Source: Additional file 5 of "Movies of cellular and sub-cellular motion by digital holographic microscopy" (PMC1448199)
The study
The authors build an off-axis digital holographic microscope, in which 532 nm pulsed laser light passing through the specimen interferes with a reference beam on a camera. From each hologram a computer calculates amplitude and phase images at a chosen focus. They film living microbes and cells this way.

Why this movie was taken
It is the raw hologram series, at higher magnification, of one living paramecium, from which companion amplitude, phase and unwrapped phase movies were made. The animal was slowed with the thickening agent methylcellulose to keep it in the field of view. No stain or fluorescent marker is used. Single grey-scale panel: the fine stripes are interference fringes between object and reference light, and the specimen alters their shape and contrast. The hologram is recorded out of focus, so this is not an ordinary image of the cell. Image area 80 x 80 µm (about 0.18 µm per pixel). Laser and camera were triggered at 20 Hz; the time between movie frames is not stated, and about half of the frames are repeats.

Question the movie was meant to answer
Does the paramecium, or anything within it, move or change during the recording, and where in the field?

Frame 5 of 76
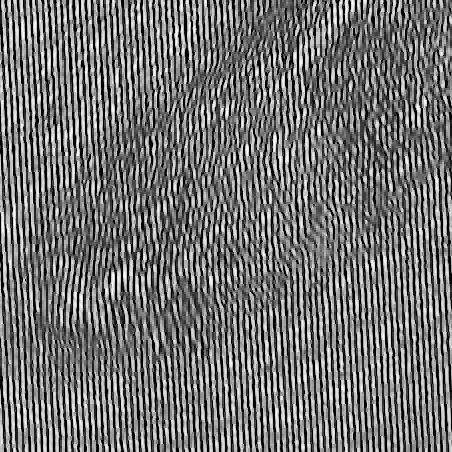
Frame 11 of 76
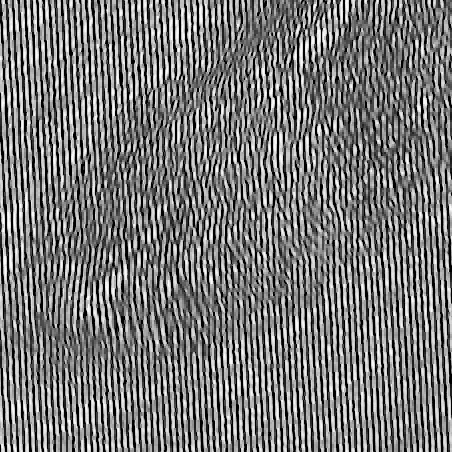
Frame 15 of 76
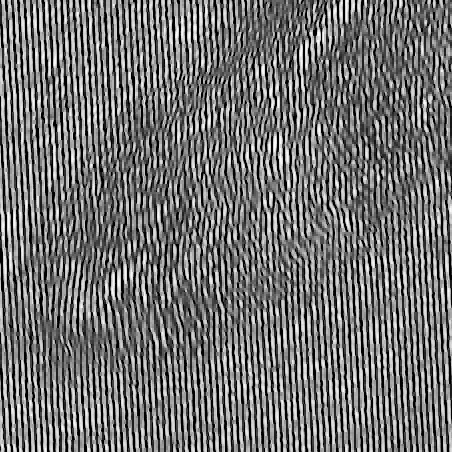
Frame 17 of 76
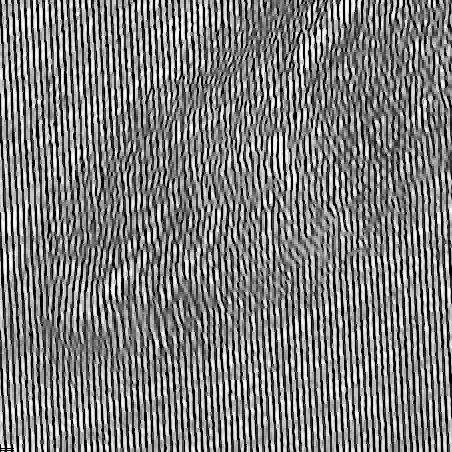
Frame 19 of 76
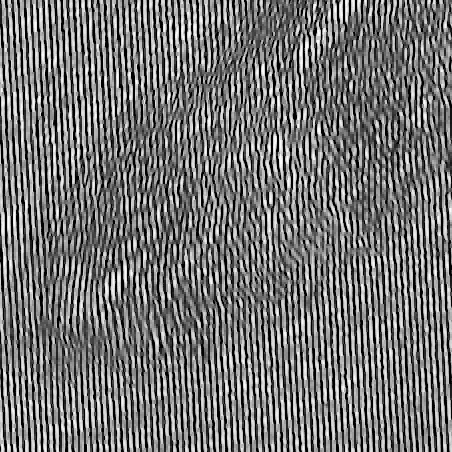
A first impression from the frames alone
A watery vacuole collapses in place in mid-body, probably a contractile vacuole discharging. Earlier refocusing of these holograms showed a round body, about 8 µm across, that slowed light less than the cytoplasm. It narrowed over successive distinct images from about frame 7, lost its border by frame 15 and was gone as a round body by frame 19. The raw fringe sheets do not show this directly. The nearby second watery body did not change, which argues against a general focus shift. Contractile vacuoles in paramecia are fixed at a pore and empty quickly, so disappearance in place fits discharge. No pore, outflow or refilling was seen. A food vacuole moving out of depth, or changing its contents, therefore remains possible. A sphere 8 µm across would hold roughly 270 fL. The background mentions no internal event, so this label-free, quantitative record of a discharge may be the most useful content of the movie.

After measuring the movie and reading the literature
Paramecium's water-pumping vacuole shrinks, as authors reported
In one event in one live paramecium, a watery sphere about 9 µm wide shrinks away in place over about eight successive images, which the authors themselves already describe as the contractile vacuole pumping out water.

The observation holds for one event in one cell, the interpretation is well supported, and the authors had already published it.

What could not be shown comes first. There is no independent repeat in 5 other movies. Collecting canals were sought and not found above chance (38 control positions). Fluid leaving the cell was sought on both flanks without a clear signal, in a weak test. The vacuole did not refill before the end, frame timing is unstated, and no pore can be seen.

What is seen is clear. The 38 distinct holograms were refocused to about 130 µm. About 43 µm from the tip, a round body slows light less than the cytoplasm around it. A sphere fit gives a deficit of 4.5 rad over 9-10 µm, an index about 0.04 lower, as expected of watery fluid (my conversion). Its equivalent diameter falls from 9.0 µm at frame 1 to 8.5 at frame 7, 6.1 at frame 15 and 4.8 at frame 21. Of 336 windows over the cell, the 12 that change most all lie on it.

Several measurements pull the other way. A weak, irregular residue remains, and the mean deficit over the site halves rather than vanishing. Sphere fits in late images still return 7-8.5 µm at lower contrast, and at planes far from focus the loss is less clear. So the border's retreat rests on the in-focus patch measurement.

Could the body simply have moved? A sphere template found it in early images at 0.58-0.65, above a control maximum of 0.51. From frame 15 on, eight images at six depths each gave 0.52 at most elsewhere, no more than before the event. A body beyond that depth range or at the frame margins would be missed.

Shrinkage in place, watery content and no displaced twin favour contractile vacuole discharge over a drifting or changing food vacuole.

The source paper settles novelty. Of these very files it says that a notable phenomenon in the phase movie is "the shrinking of the contractile vacuole as it pumps out water". Its wrapped and unwrapped phase movies show it. None of its four figures shows this cell. Searches found no nearer holographic record. Only the numbers for this single discharge are new, so interest is low.

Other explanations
1. Food vacuole moving sideways or in depth, about 3%. For: cytoplasm streams; at two off-focus planes the loss is less clear. Against: in 8 images from frame 15 to 75, six depths each, the best score away from the spot is 0.52, no higher than before the event (0.52); at best focus it is mostly the same fixed body near x=393, y=93. Outside -170 to -70 µm and the frame margins were not searched. 2. Food vacuole changing contents or being fused or emptied inside the cell, about 3%. For: a residue remains and sphere fits fall in deficit more than in diameter. Against: the border moves inward steadily, 9.0 to 5.4 µm, in frames 1-17. 3. Focus, reference-phase or wrapping artefact, under 1%. Against: every image was referenced to the medium; drift was at most about 5 px; other sites are stable; the authors' reconstructions show it too. 4. Whole-cell roll, about 1%. Against: outline and other patches hold in frames 7-19.

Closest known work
PMC1448199 (opened): same cell, holograms, event and interpretation; it differs only in giving no measurements. PMC13332306 (opened only for a keyword search without match; its search abstract places an aquaporin in the Paramecium contractile vacuole complex): same organelle, no bearing on this event. PMC11287019 (not opened; abstract): vacuole pulsation in Trypanosoma cruzi, other organism and method. Contractile vacuole discharge in Paramecium is textbook knowledge. Left as new: only the numbers for this one event.

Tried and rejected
Reconstruction within 60 µm of the hologram left the cell out of focus. Matching to the authors' amplitude movie gave only weak correlations (best 0.07), so focus was judged from the cell-edge rim. A first sphere fit was centred wrongly and redone; its late values of 7-8.5 µm disagree with the patch diameters and are reported as counter-evidence. Collecting canals: no pattern above 38 control positions. Outflow: no clear signal, weak test. Refilling: none by frame 75. My earlier wording that refocusing excludes a depth shift was too strong; the depth and position search in a check replaces it, with its limits stated.

